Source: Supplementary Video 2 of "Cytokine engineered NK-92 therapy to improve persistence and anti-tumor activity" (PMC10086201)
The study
The authors engineer the human natural killer line NK-92 to carry interleukin-2 (IL-2) tethered to its plasma membrane (MBP NK cells), and compare these with parental NK-92 cells in culture and in mice.

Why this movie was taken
It is one of six movies (S1-S6) of NK cells sharing small PDMS microwells with K562 human leukaemia cells, at effector-to-target ratios of 2:1, 1:1 or 1:2, in medium without added IL-2. The file has no condition label; whether the NK cells are parental or MBP, and which ratio is shown, is unsure. NK cells are stained with CellTracker blue, K562 cells with calcein AM (green, live-cell dye); ethidium homodimer 1 (red) marks dead cells. MBP NK cells also carry mCherry. Confocal live imaging, with fluorescence over a grey transmitted-light view; one whole well is centred, with parts of neighbouring wells around it. Frame interval, duration and scale are not given.

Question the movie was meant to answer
How do NK cells and K562 cells in the same well behave over time, and do any K562 cells die, and when?

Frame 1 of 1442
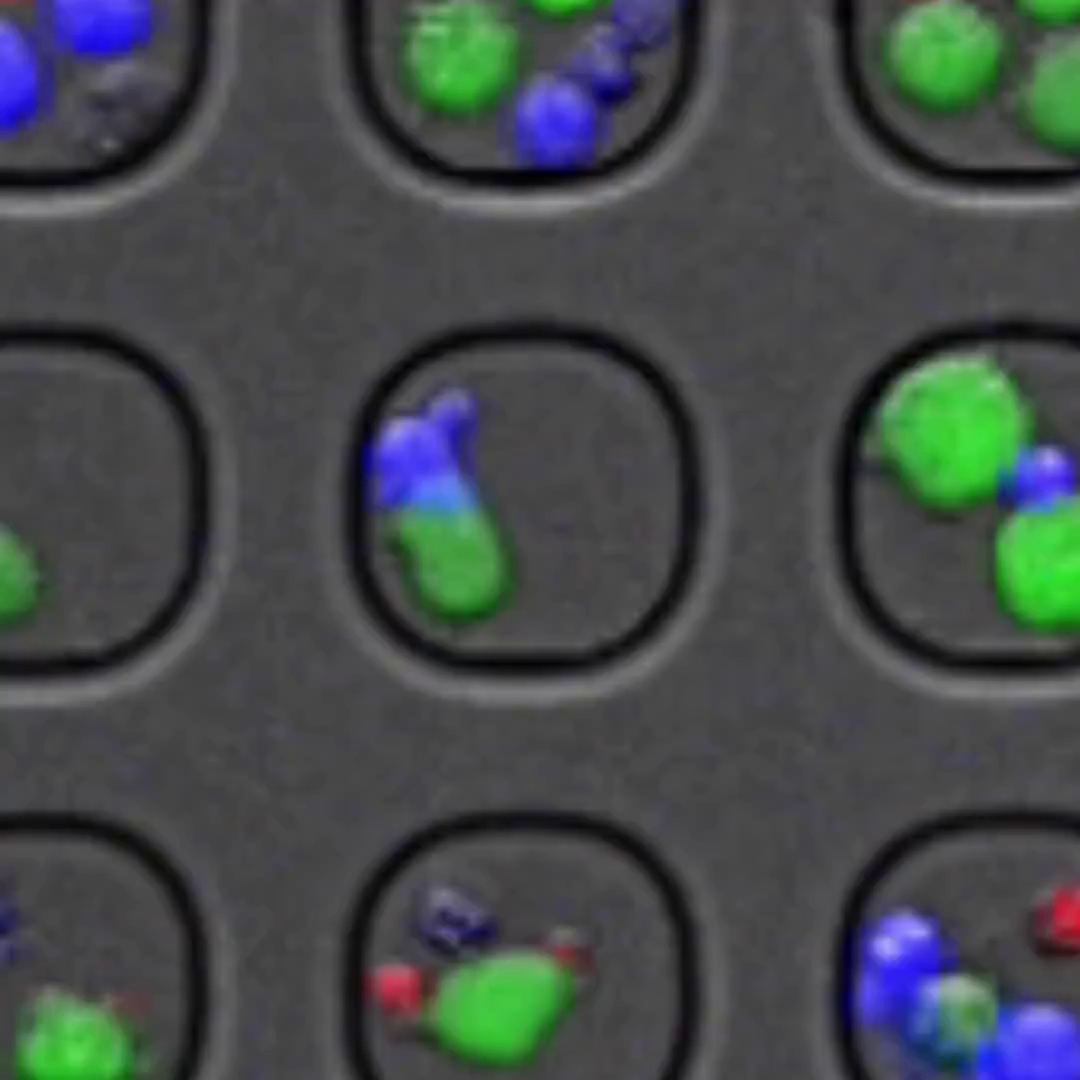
The central well holds a natural killer encounter that has already begun: NK-92 cell material, marked by CellTracker, is pressed end to end against a single K562 leukaemia cell. K562 cells lack surface HLA-A, -B and -C and carry ligands for NKG2D and the natural cytotoxicity receptors (PMC6352444), so they engage activating NK receptors with little inhibition. A committed NK cell then turns its lytic granules toward the contact and releases perforin and granzymes. Membrane rupture should let calcein escape and ethidium homodimer reach the DNA, although an apoptotic target can keep calcein until its membrane fails. NK-92 cells normally depend on IL-2, so medium without it tests whether they can stay active, and whether tethered IL-2 can substitute.

The K562 cell is alive for now, since it retains calcein and shows no ethidium. It is elongated and dimmer than the targets next door, which could mean early damage but equally uneven dye loading. The NK side has a main body and a narrow lobe, either one cell with a uropod-like tail or two cells, so the ratio is 1:1 or 2:1. The overlap of the two dyes at the contact shows close apposition, not a proven lytic synapse. Ethidium-positive bodies in neighbouring wells show some death preceded filming. No mCherry is evident in the NK cells, but none is evident in the companion movies at either level of killing, so its absence can't tell parental from MBP cells.

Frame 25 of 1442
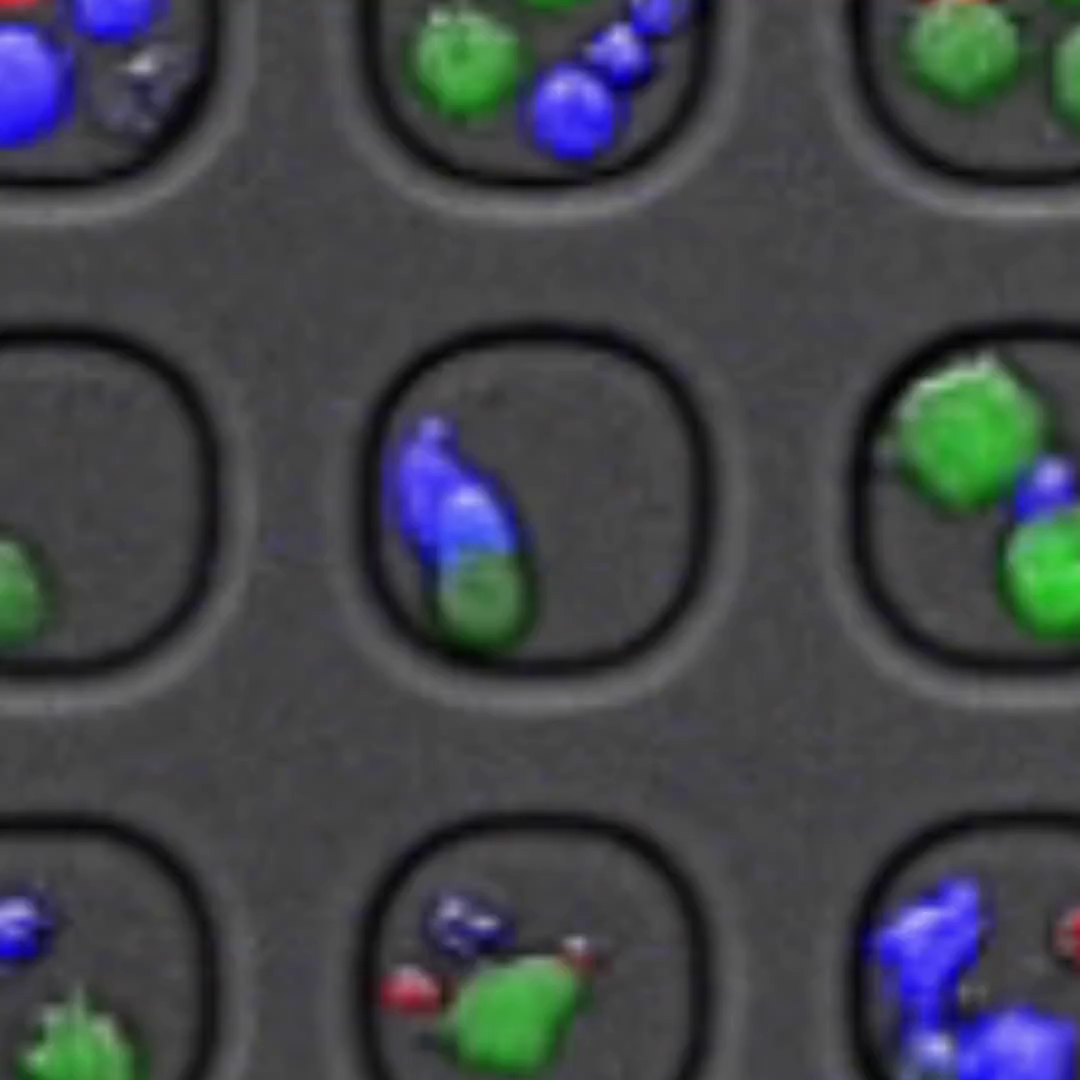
The NK-92 cells keep hold of the K562 target and reshape against it, as motile killers do while testing or strengthening a contact. The NK side now looks like two bodies, one stretched along the well wall with a narrow tip and one wedged against the target, so two NK cells are more likely than the single cell with a uropod I allowed earlier. Less of the K562 cell remains uncovered, and its exposed end is shorter and rounder. It may be shrinking or rounding, or the NK cell may simply be lying over it.

The K562 cell's calcein is weaker, but targets in other wells dim too, so bleaching, slow dye leakage or focus explains this as well as perforin damage does. Without ethidium entry, I can't call it dead. In a neighbouring well, NK cells have extended and changed shape, and a small calcein-positive body beside them has lost most of its visible signal, through leakage or because it is now covered.

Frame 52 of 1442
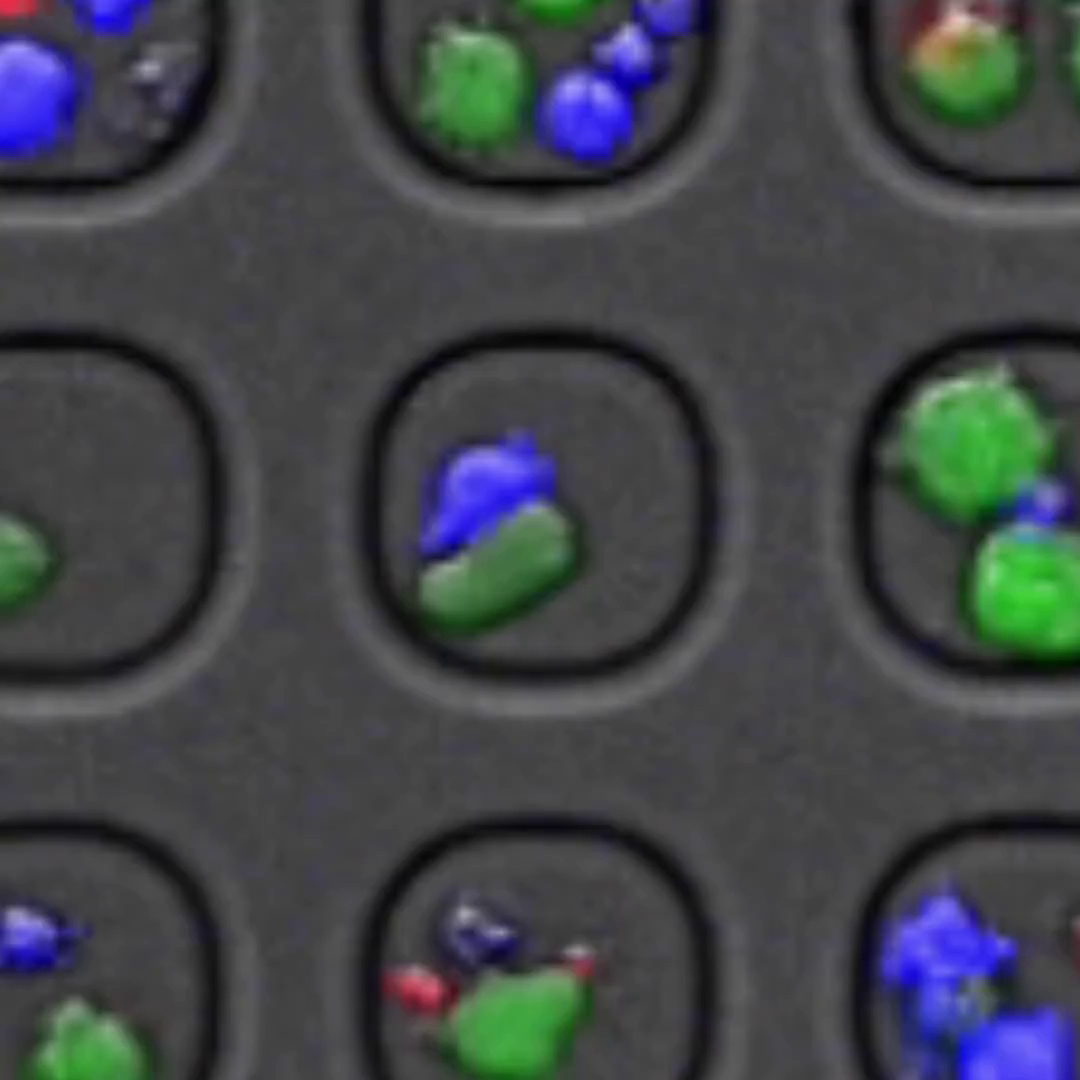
The NK-92 side has exchanged its end-on hold on the K562 cell for a broad, flattened contact along the target's flank, and the pair has turned together and moved off the well wall. Spreading like this needs actin remodelling in the NK cell and integrin adhesion (in other work, LFA-1 binding ICAM-1). It would widen the area for receptor engagement, but whether granules have been delivered cannot be seen.

The K562 cell shows its full elongated body again, so its apparent shortening earlier was mostly cover by the NK cell, not shrinkage. It still holds dim calcein and admits no ethidium, so its membrane is intact. The NK side is now one compact mass with a small projection, which weakens my two-cell reading. The shift appears as a jump between held images, so its speed can't be judged.

In a neighbouring well, ethidium signal now overlaps one edge of a calcein-positive K562 cell. This could be early membrane failure, but a dead body was already beside it and may simply have slid over it.

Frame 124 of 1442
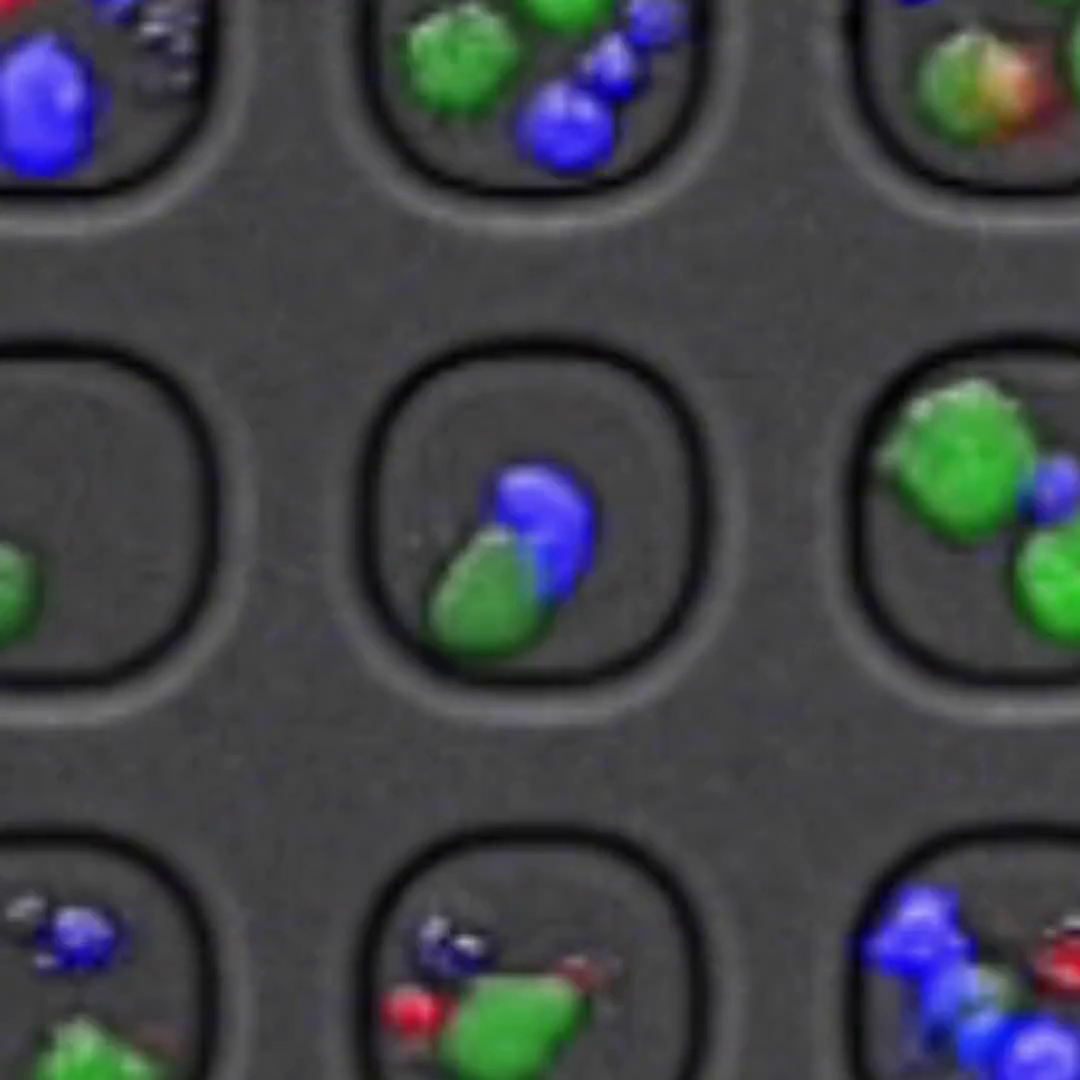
The NK-92 cell keeps crawling over the K562 target without letting go: it leaves the flank to cap one end, narrows there, then slides down to wrap a side again. A contact that moves this much suggests adhesion sites are continually being remade, though a mobile contact can still deliver granules. Because the CellTracker signal stays one continuous body through these shape changes, a single NK cell is now the better reading, so 1:1 in this well.

The K562 cell briefly shows a crease across its middle, then becomes smooth again and ends shorter and pear-shaped. The crease's disappearance argues against completed division; NK pulling or bending is likelier. The shortening may be partly cover, since the dyes overlap at the contact. Calcein remains and no ethidium enters, so this target's membrane still holds.

In the neighbouring well with mixed signals, the ethidium-positive material shifts around the K562 cell, which keeps its calcein. That favours a separate dead body sliding over it, rather than membrane failure.

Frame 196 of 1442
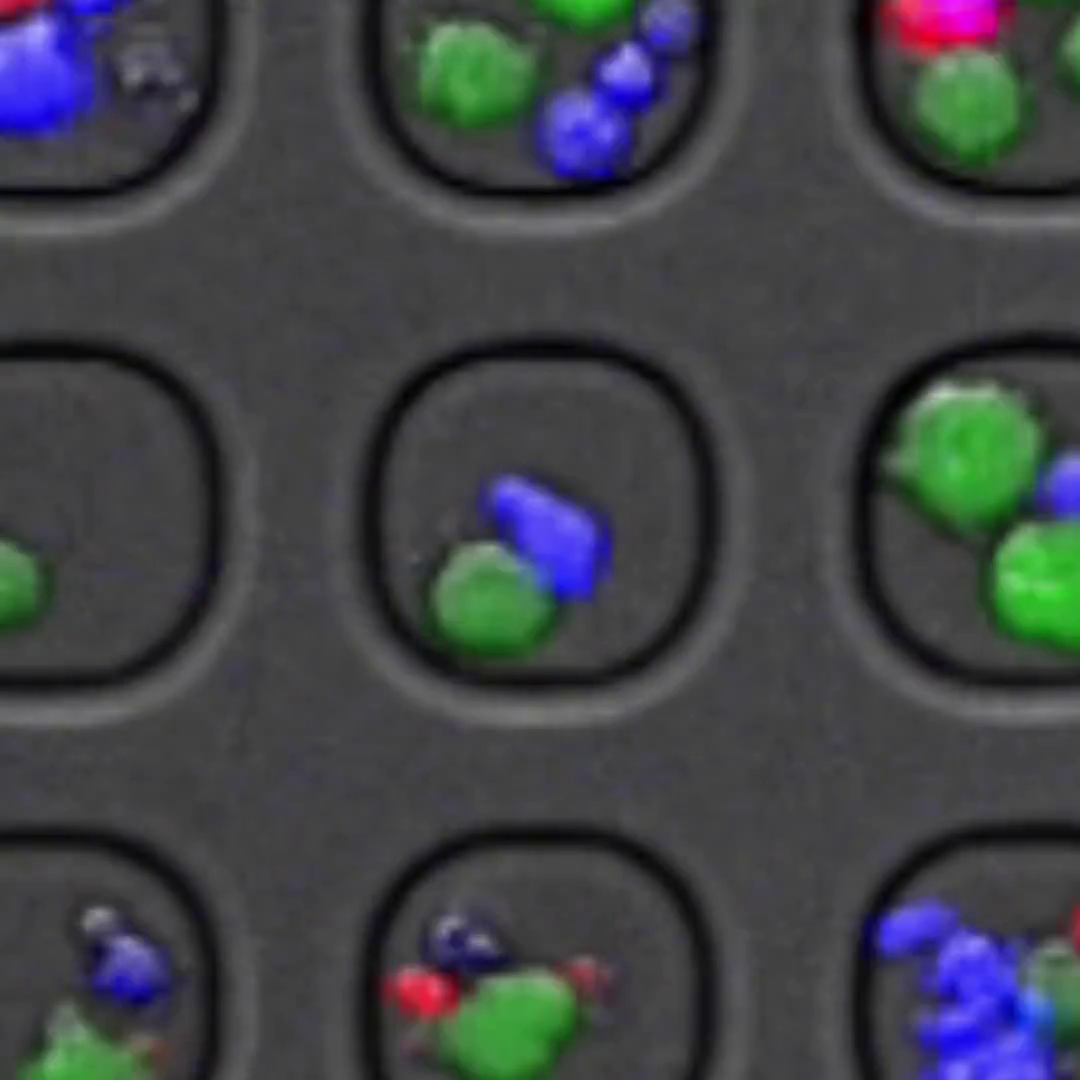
The NK-92 cell stays anchored to the K562 target while the rest of its body extends and retracts. It stretches into a lobed tail reaching away from the contact, then pulls the tail in and ends compact and angular with a short projection. That return to one body supports a single polarised cell with a uropod-like rear, probably driven by actomyosin contraction, and the NK cell is plainly still active.

The K562 cell has rounded up from its pear shape as the NK contact narrowed to one side. Relief from NK pulling could explain this, as could early apoptotic or mitotic rounding. Its outline is smooth, without blebs, and with calcein kept and ethidium excluded there is still no sign of killing.

In the neighbouring well with mixed signals, the K562 cell now shows only calcein, confirming that the ethidium-positive material was a separate body. Beside it lies material carrying both CellTracker and red signal, perhaps a dead NK cell, an NK cell overlapping a corpse, or mCherry, which this channel can't separate.

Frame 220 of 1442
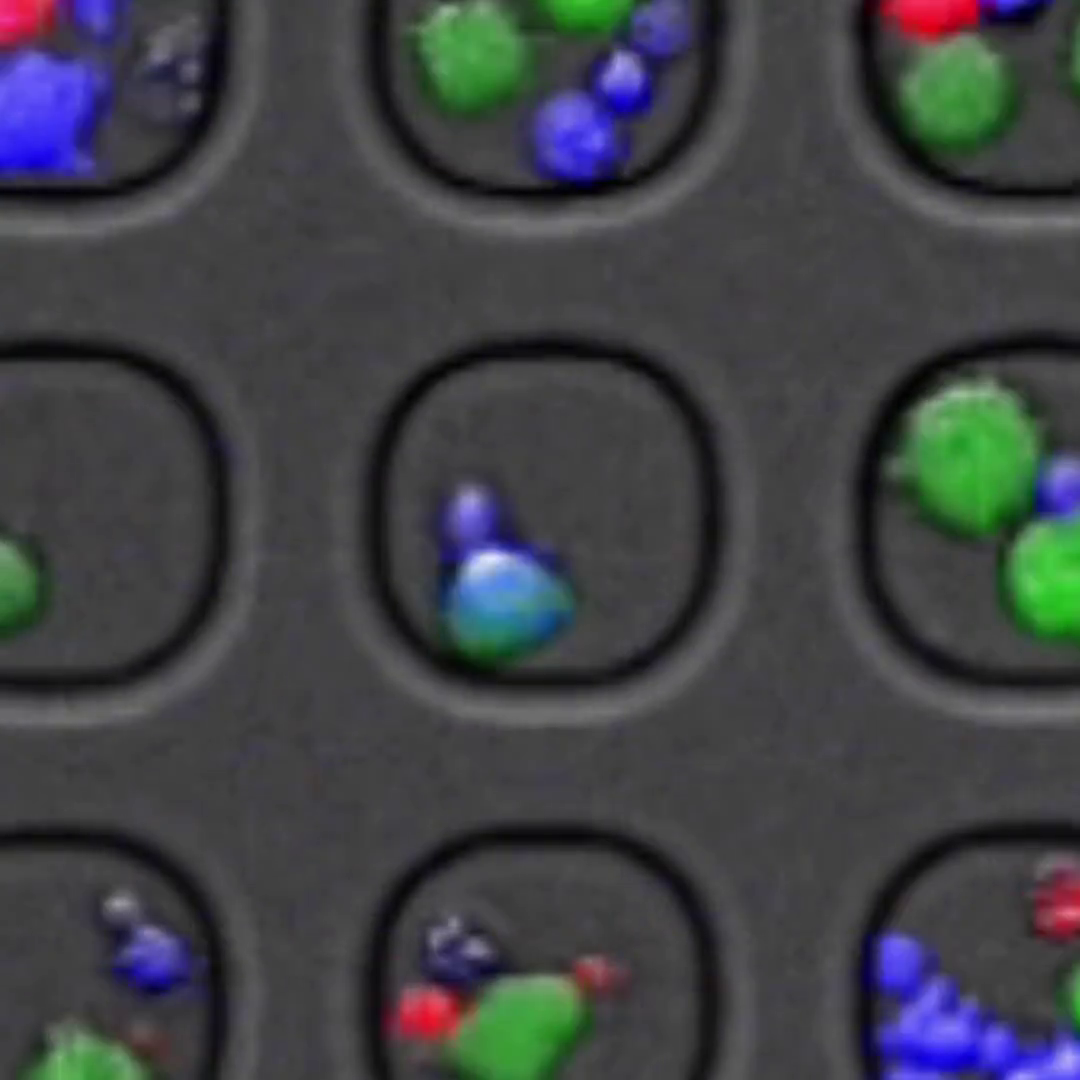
The NK-92 cell has gone from gripping one side of the K562 target to spreading across most of it, probably by crawling over or under it. CellTracker and calcein now overlap over nearly the whole target, while a small rounded NK lobe stays outside, joined by a narrow neck. This fits a spread front with a trailing uropod. One cell lying above the other is the simplest reading, but dye transfer or partial entry of the NK cell into the target can't be excluded. The broad cover could enlarge the signalling contact, though it doesn't show granule release. The K562 cell keeps calcein and admits no ethidium, so there is still no visible membrane failure.

In the neighbouring well with mixed signals, the doubly labelled material has separated into an ethidium-positive body and adjoining CellTracker-positive NK material. That favours an NK cell having overlapped a corpse, and weakens the dead-NK and mCherry explanations I left open.

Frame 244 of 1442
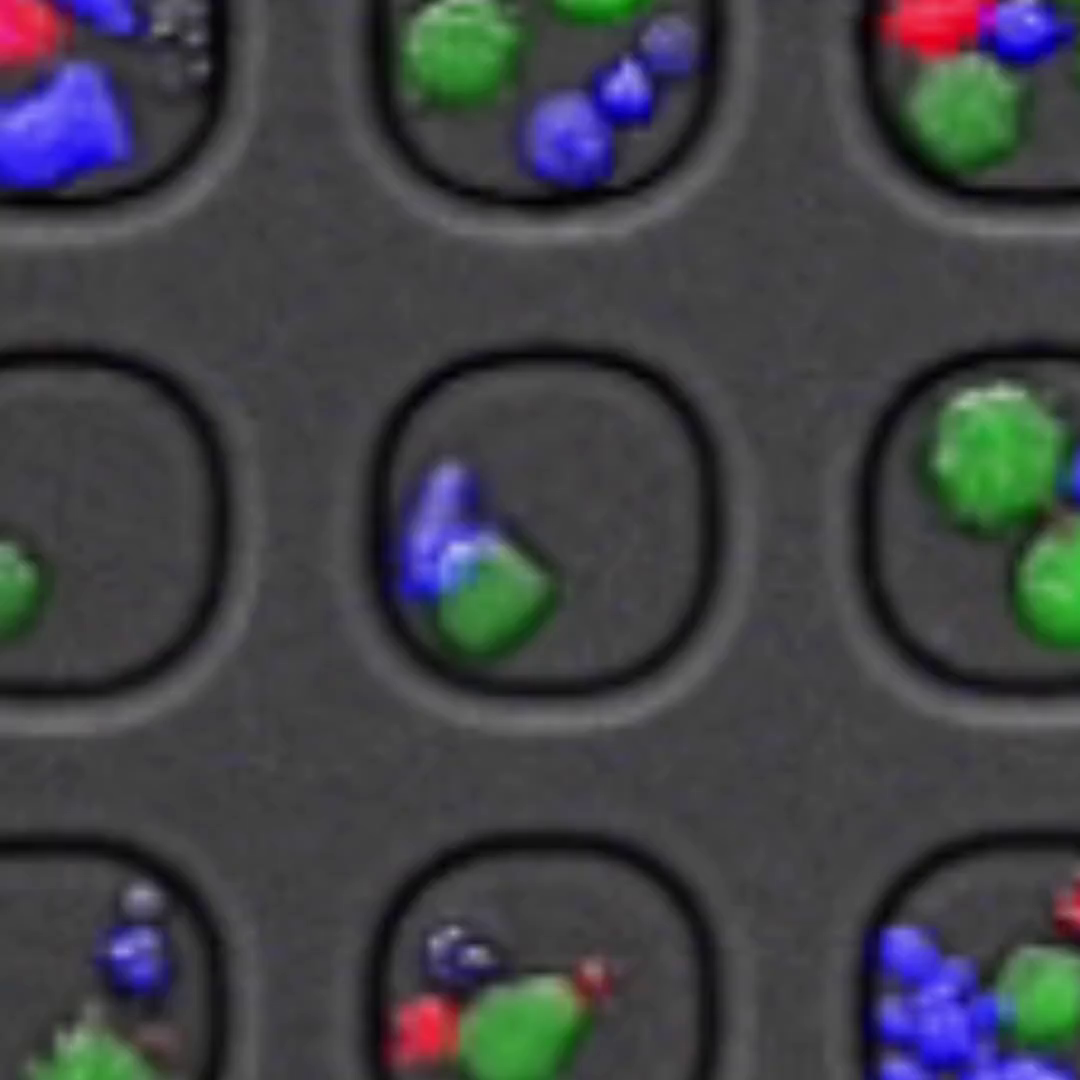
The NK-92 cell has pulled back from its broad spread over the K562 target and now grips only one flank, with its body stretched along the well wall and tapering away from the contact. CellTracker overlap has shrunk to a patch at the contact, and most of the target shows calcein alone. This reversal supports my reading that the NK cell was lying over or under the target; lasting dye transfer would have left CellTracker behind. Brief partial entry is not strictly excluded, but is less likely. The NK cell probably retracted by actomyosin contraction while adhesion held at the flank.

The uncovered K562 cell is somewhat angular, perhaps deformed by the NK cell's pull, but it keeps calcein and excludes ethidium. The broad contact has therefore caused no visible membrane failure, although a delayed apoptotic response remains possible.

In a neighbouring well, a calcein-positive K562 cell has moved up against a cluster of NK cells, and is also still alive.

